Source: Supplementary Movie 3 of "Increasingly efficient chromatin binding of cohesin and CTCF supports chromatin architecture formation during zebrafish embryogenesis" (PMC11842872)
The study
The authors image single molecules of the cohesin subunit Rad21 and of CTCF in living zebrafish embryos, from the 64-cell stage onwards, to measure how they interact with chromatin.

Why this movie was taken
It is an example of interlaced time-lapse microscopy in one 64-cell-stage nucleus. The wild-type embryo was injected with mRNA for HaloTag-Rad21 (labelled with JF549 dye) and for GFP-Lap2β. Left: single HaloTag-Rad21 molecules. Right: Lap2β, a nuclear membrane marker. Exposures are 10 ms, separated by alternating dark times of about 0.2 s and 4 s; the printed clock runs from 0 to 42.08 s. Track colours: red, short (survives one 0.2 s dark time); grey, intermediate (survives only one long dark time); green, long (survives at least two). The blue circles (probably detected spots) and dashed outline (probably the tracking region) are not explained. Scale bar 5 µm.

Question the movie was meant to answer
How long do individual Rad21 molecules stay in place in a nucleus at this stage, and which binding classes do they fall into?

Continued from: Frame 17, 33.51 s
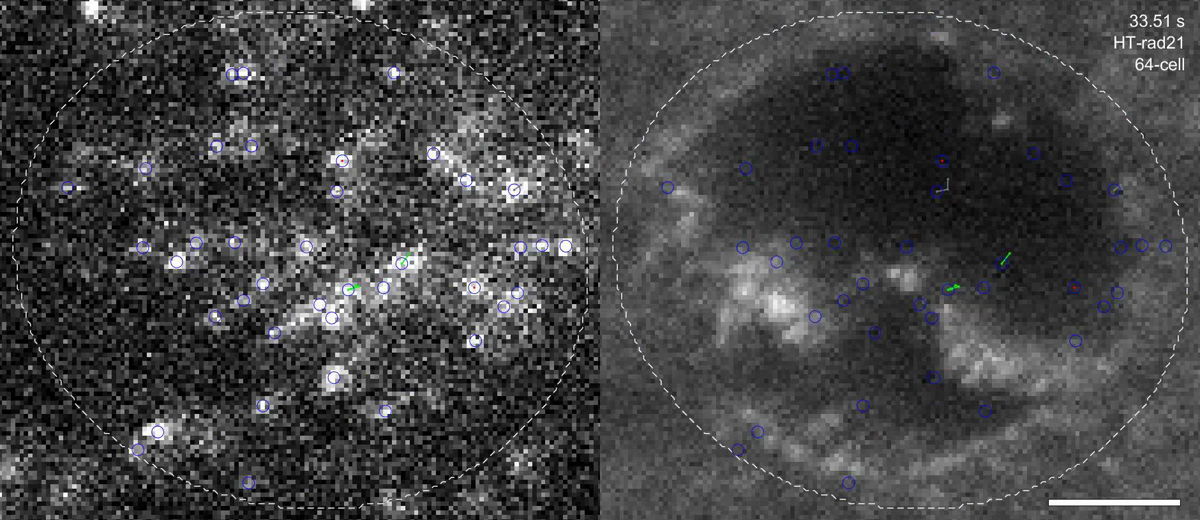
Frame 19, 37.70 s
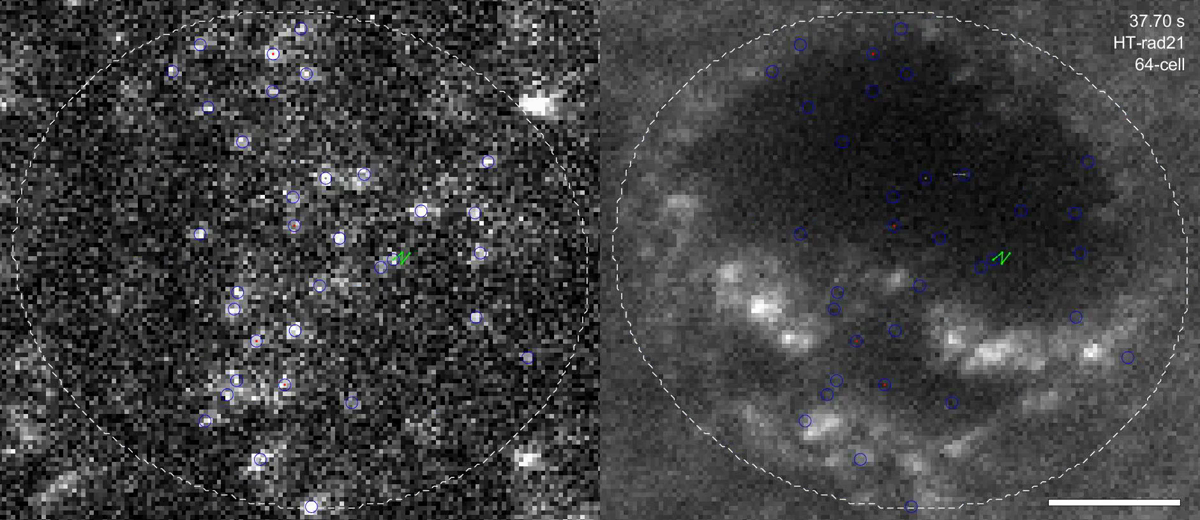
Cohesin's best-supported long binder in this interval is lost. The Rad21 molecule beside the partition shifts about 0.2 µm to 33.71 s, then has no successor by 37.70 s, so its observed stay ends at about 8.6 s or soon after. Release, bleaching and focus loss remain possible, and a second detection beside it at 33.71 s leaves even its last link uncertain.

The deeper long-class molecule now survives its second long dark time, about 8.2 s in all, but its support is weaker. It zigzags by 0.4-0.5 µm at every step, as far in 0.2 s as in 4 s, and another detection lies beside its endpoint. It could be cohesin on chromatin wobbling within a small territory, or a chain of chance pairings.

Both short-class tracks moved about 0.4 µm and ended. Two intermediate links appear to cross the long gap: one of about 0.4 µm in the interior, and a tight one of about 0.15 µm at the rim, where it need not be on chromatin. The pool remains mostly mobile.

Lap2β along arch and sheet breaks into bright beads while the gap beside the tip patch persists, and new patches brighten in the smaller lobe near the rim, still fitting a perforated partition at changing focus.

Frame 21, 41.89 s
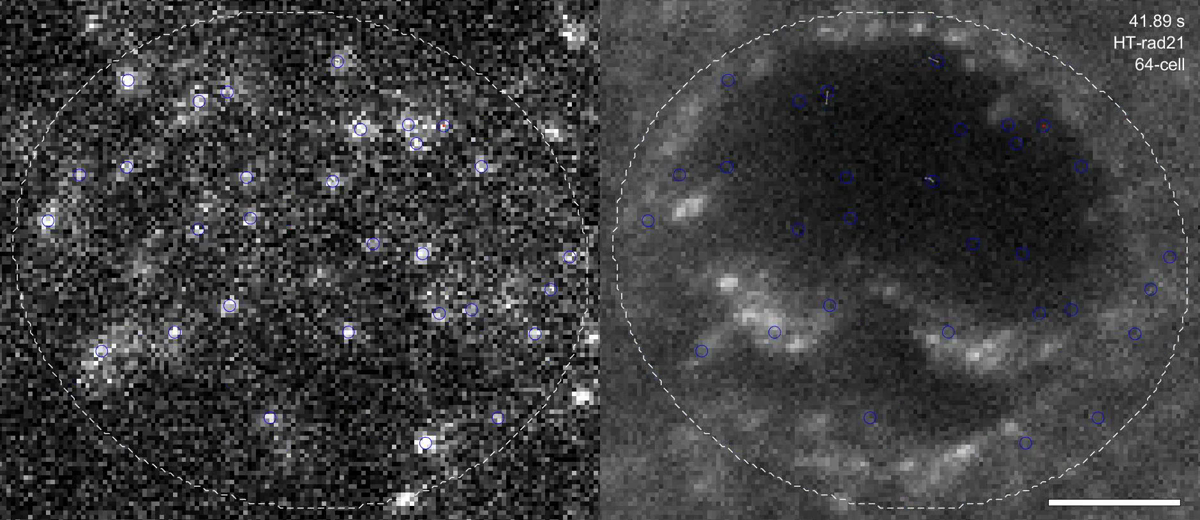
The deeper long-class Rad21 molecule is lost within 0.2 s, by 37.90 s, so its track ends at about 8.2 s. With its large zigzags and a rival detection at its endpoint, this further favours a chain of chance pairings, although release, bleaching or focus loss remain possible.

Better evidence for binding comes from an intermediate molecule in the interior, which shifts about 0.15 µm over both the 0.2 s and the 4 s gap, as expected for cohesin on wobbling chromatin. A second tight link, of about 0.1 µm over the long gap, lies on the rim, so chromatin attachment is less certain there. The other two intermediate links span 0.35-0.45 µm and are weaker. All four short-class tracks moved 0.3-0.5 µm and ended by 41.89 s, one inside a bright, blurred spot that also vanished. In mouse embryonic stem cells, stably bound cohesin stays for about 22 minutes (PMC5446243); these stays of seconds are lower limits set partly by bleaching and focus.

Lap2β shows the tip patch and the smaller lobe's patches dimming while arch and sheet body stay in place, which fits continued drift in focus.

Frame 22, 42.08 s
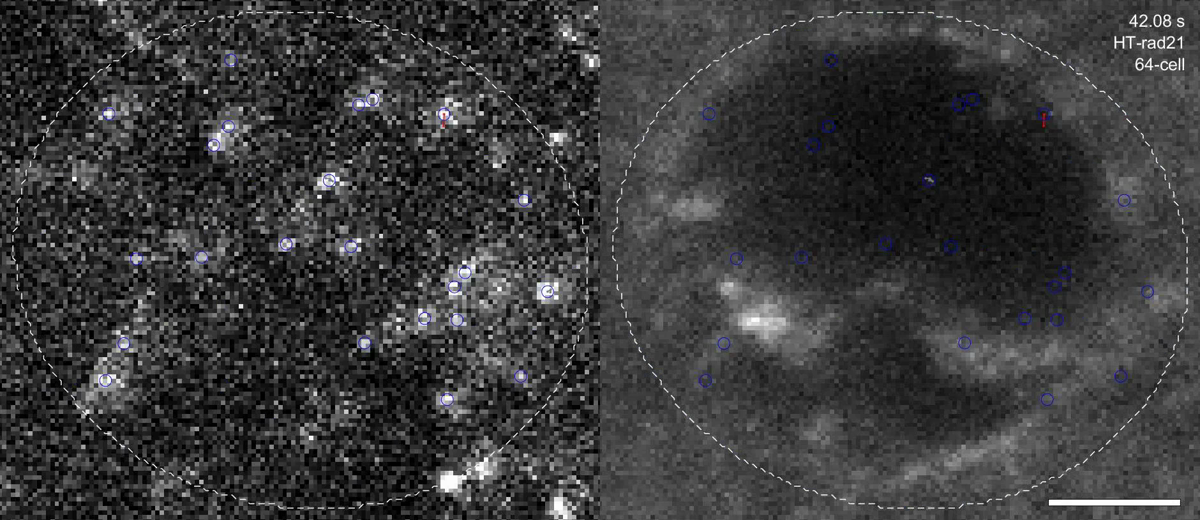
Most of this nucleus's Rad21 is still exchanging as the movie ends, but the confined interior molecule stays held. It shifts only about 0.1 µm, so its observed stay reaches roughly 4.4 s. Three small steps in a row fit cohesin on chromatin better than chance pairing does. Its intermediate class is partly set by the recording ending, since it had no chance to pass a second long gap.

Two other tracks are drawn among 23 detections. The tight intermediate molecule on the rim moved about 0.15 µm and reaches about 4.2 s. A short-class molecule near the rim moved about 0.4 µm within a blurred spot. The two weaker intermediate tracks both ended within 0.2 s, as expected if they were chance pairings. Detections have fallen from 46 at the start, and the nuclear Rad21 haze has dimmed more than the signal outside. Bleaching of the nuclear pool or focus drift could do this, so fewer late links need not mean less binding.

Lap2β still encloses the nucleus, with no sign of mitotic breakdown. The partition keeps its place and dims slightly.

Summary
Cohesin must load onto chromatin within the few minutes of each cleavage-stage interphase. In this nucleus most HaloTag-Rad21 behaves as a mobile pool: of 46 detections at 0 s, only eight could be followed to 0.20 s, and turnover stayed rapid throughout. A few molecules lasted longer. One beside the inward membrane sheet persisted from 0 to 8.38 s. Two near the sheet's hooked tip, first seen at 8.58 s, lasted until at least 16.75 s; the link to 20.94 s is doubtful. Another, from 25.13 to 33.71 s, may continue one of these. A fifth, from 29.52 to 37.70 s, zigzagged and could be a chain of chance pairings. A tightly confined interior molecule, and another on the rim, were still held at 42.08 s. Lap2β enclosed the nucleus throughout, with no sign of mitotic breakdown, while its internal partition changed gradually over the long gaps, probably through focus drift. Detections fell to 23 by the end and the nuclear Rad21 haze dimmed, probably through bleaching or focus drift.

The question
Partly. Rad21 falls into all three classes, and most detections persist too briefly to be linked at all. Short tracks cross only a 0.2 s dark time (0.20 and 8.58 s). Intermediate tracks cross one 4 s gap, but most shift 0.3-0.45 µm; the confined molecule at 41.89-42.08 s is the best example. Detections paired between unrelated frames give about four links per interval, against about six in real sequence, and mainly steps below 0.2-0.3 µm exceed chance. Long tracks are better supported: five here, against about one expected by chance. They last about 8.2-8.6 s on safer links (8.38, 16.75, 33.51 and 37.70 s), mostly as lower limits, since bleaching, focus loss and mispairing are mixed with release. In the study's 24 hpf movie with the same timing, at least one Rad21 molecule stays for all 42 s and 4 s steps are mostly below 0.2 µm, so bleaching alone need not end tracks at 8 s, if the illumination matched. True residence times and bound fractions need many nuclei and bleaching-corrected fits.

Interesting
1. A Lap2β partition crosses the interphase nucleus (0.00, 20.94 and 33.51 s), possibly where karyomeres fused incompletely. Two other 64-cell nuclei filmed in this study also have internal membranes, whereas the one 24 hpf nucleus shows none. I am confident of the membrane, less of its origin. Z-stacks from mitotic exit, with a chromatin label, would separate karyomere remnants from infoldings.

2. Four of the five long tracks lie beside the sheet or its tip, two of them, perhaps one molecule, at nearly the same place between 8.58 and 33.71 s. The small area around the tip holds only about 7% of all detections, and a long-bound molecule in another 64-cell nucleus also sits at a sheet's tip. Chromatin near this membrane could hold cohesin longer, but confidence is low: tracks are few and dense spots favour mispairing. Sparser labelling, and comparing track positions with randomised ones across many nuclei, would test it.

3. Bright, blurred Rad21 spots come and go within 0.2 s, notably at 25-29.5 s. They could be mobile cohesin clusters, overlapping molecules or dye aggregates. In the study's continuous 64-cell movie, bright spots persist for 0.3-0.5 s and typically drift 0.3-1 µm in 0.2 s, so mobile particles are plausible; I still cannot choose. Stepwise bleaching and a dye-only control would distinguish them.

